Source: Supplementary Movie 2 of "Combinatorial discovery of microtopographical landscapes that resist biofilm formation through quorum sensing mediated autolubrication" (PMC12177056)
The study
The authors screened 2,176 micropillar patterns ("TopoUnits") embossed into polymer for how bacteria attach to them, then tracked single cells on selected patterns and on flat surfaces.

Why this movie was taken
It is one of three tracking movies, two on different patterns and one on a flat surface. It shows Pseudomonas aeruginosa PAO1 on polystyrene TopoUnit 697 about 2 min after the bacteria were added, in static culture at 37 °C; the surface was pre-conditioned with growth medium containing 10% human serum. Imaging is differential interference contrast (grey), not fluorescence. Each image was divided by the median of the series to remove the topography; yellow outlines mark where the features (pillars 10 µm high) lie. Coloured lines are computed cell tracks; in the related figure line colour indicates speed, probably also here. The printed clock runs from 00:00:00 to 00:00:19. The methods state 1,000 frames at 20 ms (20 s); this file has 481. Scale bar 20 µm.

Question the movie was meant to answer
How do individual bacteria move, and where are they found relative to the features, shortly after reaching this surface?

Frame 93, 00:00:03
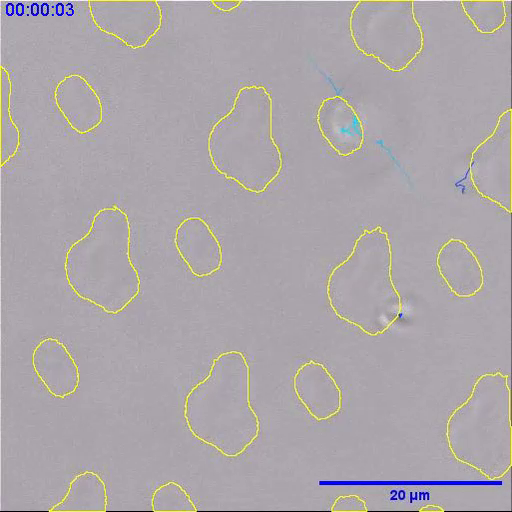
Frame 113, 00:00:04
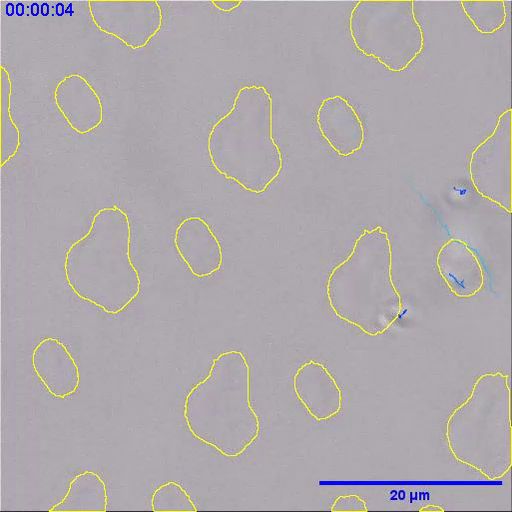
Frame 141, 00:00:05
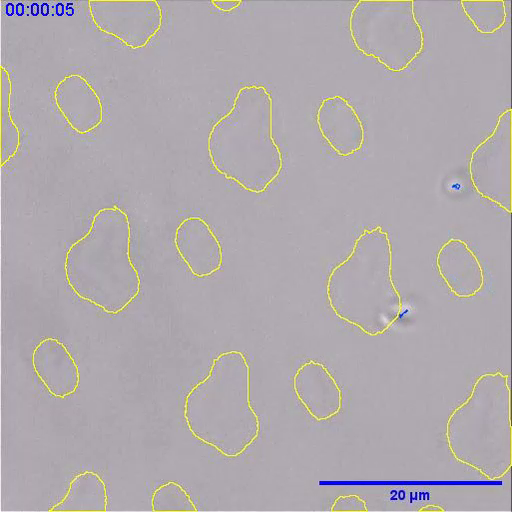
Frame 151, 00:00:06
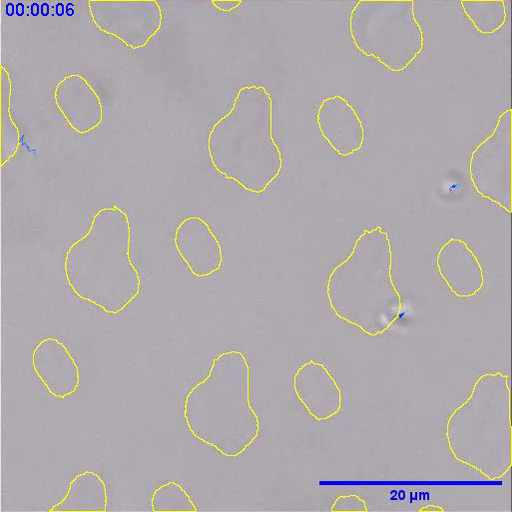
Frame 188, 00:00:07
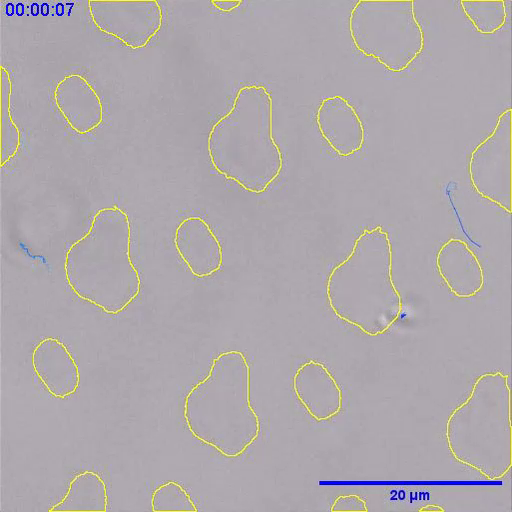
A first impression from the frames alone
The shared heading of passing and defocused cells coincides with a row axis of the pillar pattern. Seen: the roughly 20 µm/s cell runs from one oval to the next oval in the same row. The slow halo follows the neighbouring row of large pillars, and the late bands run parallel to both. By eye, these headings and the line joining successive like pillars agree to within several degrees. The notes recorded the shared diagonal but not its match to the pattern axis. Inference: either a residual current happens to lie along a pattern axis, or the pillar rows steer cells or fluid. The slow halo crosses pillar outlines, so it probably lies above the tops, which favours a current for that object. The similar drift noted in the authors' flat-surface movie also favours a current. Lane guidance remains possible for the cell near the focal plane. If this is unrecognised, alignment with the pattern could be read as topographic guidance in a nominally static culture.

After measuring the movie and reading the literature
Heading along pillar rows needs no pillars
Two blurred bacteria move along a row of pillars, but a blurred object in the authors' pillar-free movie moves in the same direction and at the slower one's speed, so a weak current is more likely than guidance by pillars, although this was not tested directly.

The tests that would settle this, rotating the chip and adding passive beads or a non-swimming strain, cannot be run on these files, and one check, in the 881 movie, came out negative. With that said, the movies do bear on whether pillars set the heading.

The match with the pattern is real for two of the four items named. The lattice is square, 20.6 µm, with an axis at 50.2°. The cell passing two ovals moves at 51-53° and about 18-19 µm/s. The blurred halo crossing large pillars moves at 48-50° and about 7 µm/s. The following arc is looser, 31-44°, and the late bands could not be measured. Only four of eight long tracks lie within 10° of the axis, and two of these are one cell. Another swimmer arches over a pillar and turns away.

The strongest evidence against a need for pillars is the flat movie. There one large blurred object moves at 52.7° and 6.9 µm/s, with a whole-field peak at 54° and 6.8 µm/s, far above a shuffled-frame null early on. Heading and speed agree with the 697 halo.

The evidence for a standing current is thinner. The flat result covers 4 of 12 time blocks, at the start. Other flat tracks show no clear common drift: 11 of 17 have a component along it and 2 of 17 lie within 15°. In the 881 movie only 1 of 12 blocks shows the slow heading, while an added copy of the 697 halo was recovered in 12 of 12. So 881 held no such halo: nothing blurred drifted by, or that well was still.

I conclude that a weak current carrying the slow defocused objects is the likeliest reading, about 65%, with one lattice axis along it by chance. A single direction falls within 5° of an axis of a square lattice about one time in nine. An open, deep, warmed well imaged two minutes after adding liquid makes it plausible, but cause and height are inferred. The oval-passing cell may also be swimming; lane guidance of that one cell is unlikely but not excluded.

The paper plots these tracks without comment (Fig. 5b, c), states that directionality was absent on 697, and its histogram has no sharp 697 peak. By eye, halo segments appear in both the swimming and stationary panels of Fig. S7, a modest caution for track classes. Separating drift from swimming is established practice (PMC9069135).

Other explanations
1. Unrelated swimmers or cell clumps agreeing by chance (about 17%). For: one main slow object per movie; absent in 881; 4 of 8 697 tracks off axis. Against: heading and speed both agree between 697 and flat, and slow objects hold the heading for seconds.
2. Current channelled by pillar rows or chip-scale structure, so current and lattice are linked (about 10%). For: explains the coincidence; TopoUnits and chips are built on one square grid (Fig. S1a). Against: heading seen on flat without local pillars. Not excluded, since the flat chip's orientation is unknown.
3. Lane guidance of the oval-passing cell (about 8%). For: within 3° of the axis along most of a 31 µm distance, at swimming-like speed. Against: 1 cell, out of focus, passing over an oval outline; other 697 tracks arch or run at 63-78°; no peak in Fig. 5d.
4. Stage or registration drift: essentially excluded; outlines and the attached cell stay put while objects move.
Coincidence (arithmetic): one direction falls within 3° of some axis sense of a square lattice about 7% of the time, within 5° about 11%. If the objects share a current they are one trial.

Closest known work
Nearest, opened: PMC9069135 (keyword passages). Tracking of B. subtilis in a heated holographic microscope; thermal drift carries cells together, and only cells moving against it were selected as motile. Same: shared passive drift must be separated from swimming. Differs: drift substantial at 60 °C and above, no pillars, explicitly handled. What is left as new is only that a likely instance occurs, unremarked, in 2 of 3 movies of this paper and lies along a pattern axis in one.
PMC4659942 (opened, keyword passages): sealed-chamber 3D tracking; passages read do not address this.
PMC6203773 (search abstract only): pillar lattices organise dense B. subtilis into vortices; collective, not single-cell lane guidance.
PMC13078776 (search abstract only): E. coli in sidewalled lanes; a real lane effect, different geometry.
PMC12177056 (source, opened): channel guidance on 881, none claimed on 697.

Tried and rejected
Energy-centroid tracking of the early halo failed; replaced by templates and hand positions. Plain cross-correlation of 697 and 881 was contaminated by lattice-spaced peaks; the antisymmetric form was used instead. A check's 881 result is unusable because its mask covered 86% of the field; redone unmasked with an injected positive control. Angular mean headings in a check were broad and inconsistent with the peaks, and were not used. Blob tracking found 4 tracks in 697, 1 in flat and 0 in 881 where cells are visible, so its zero is not evidence. 881 overlay tracks: 12 of 31 within 15° of the 29.6° axis, 3 of those 12 going down-right; 12 of 19 others with a component along 50°: no bias shown. The flat 'small drifter' track jumped and was discarded. Blocks of 697 at 321-360 and 441-480 peak at -24°, 2.4-3.5 times null, and 161-200 at -42°, against a steady field-wide drift.

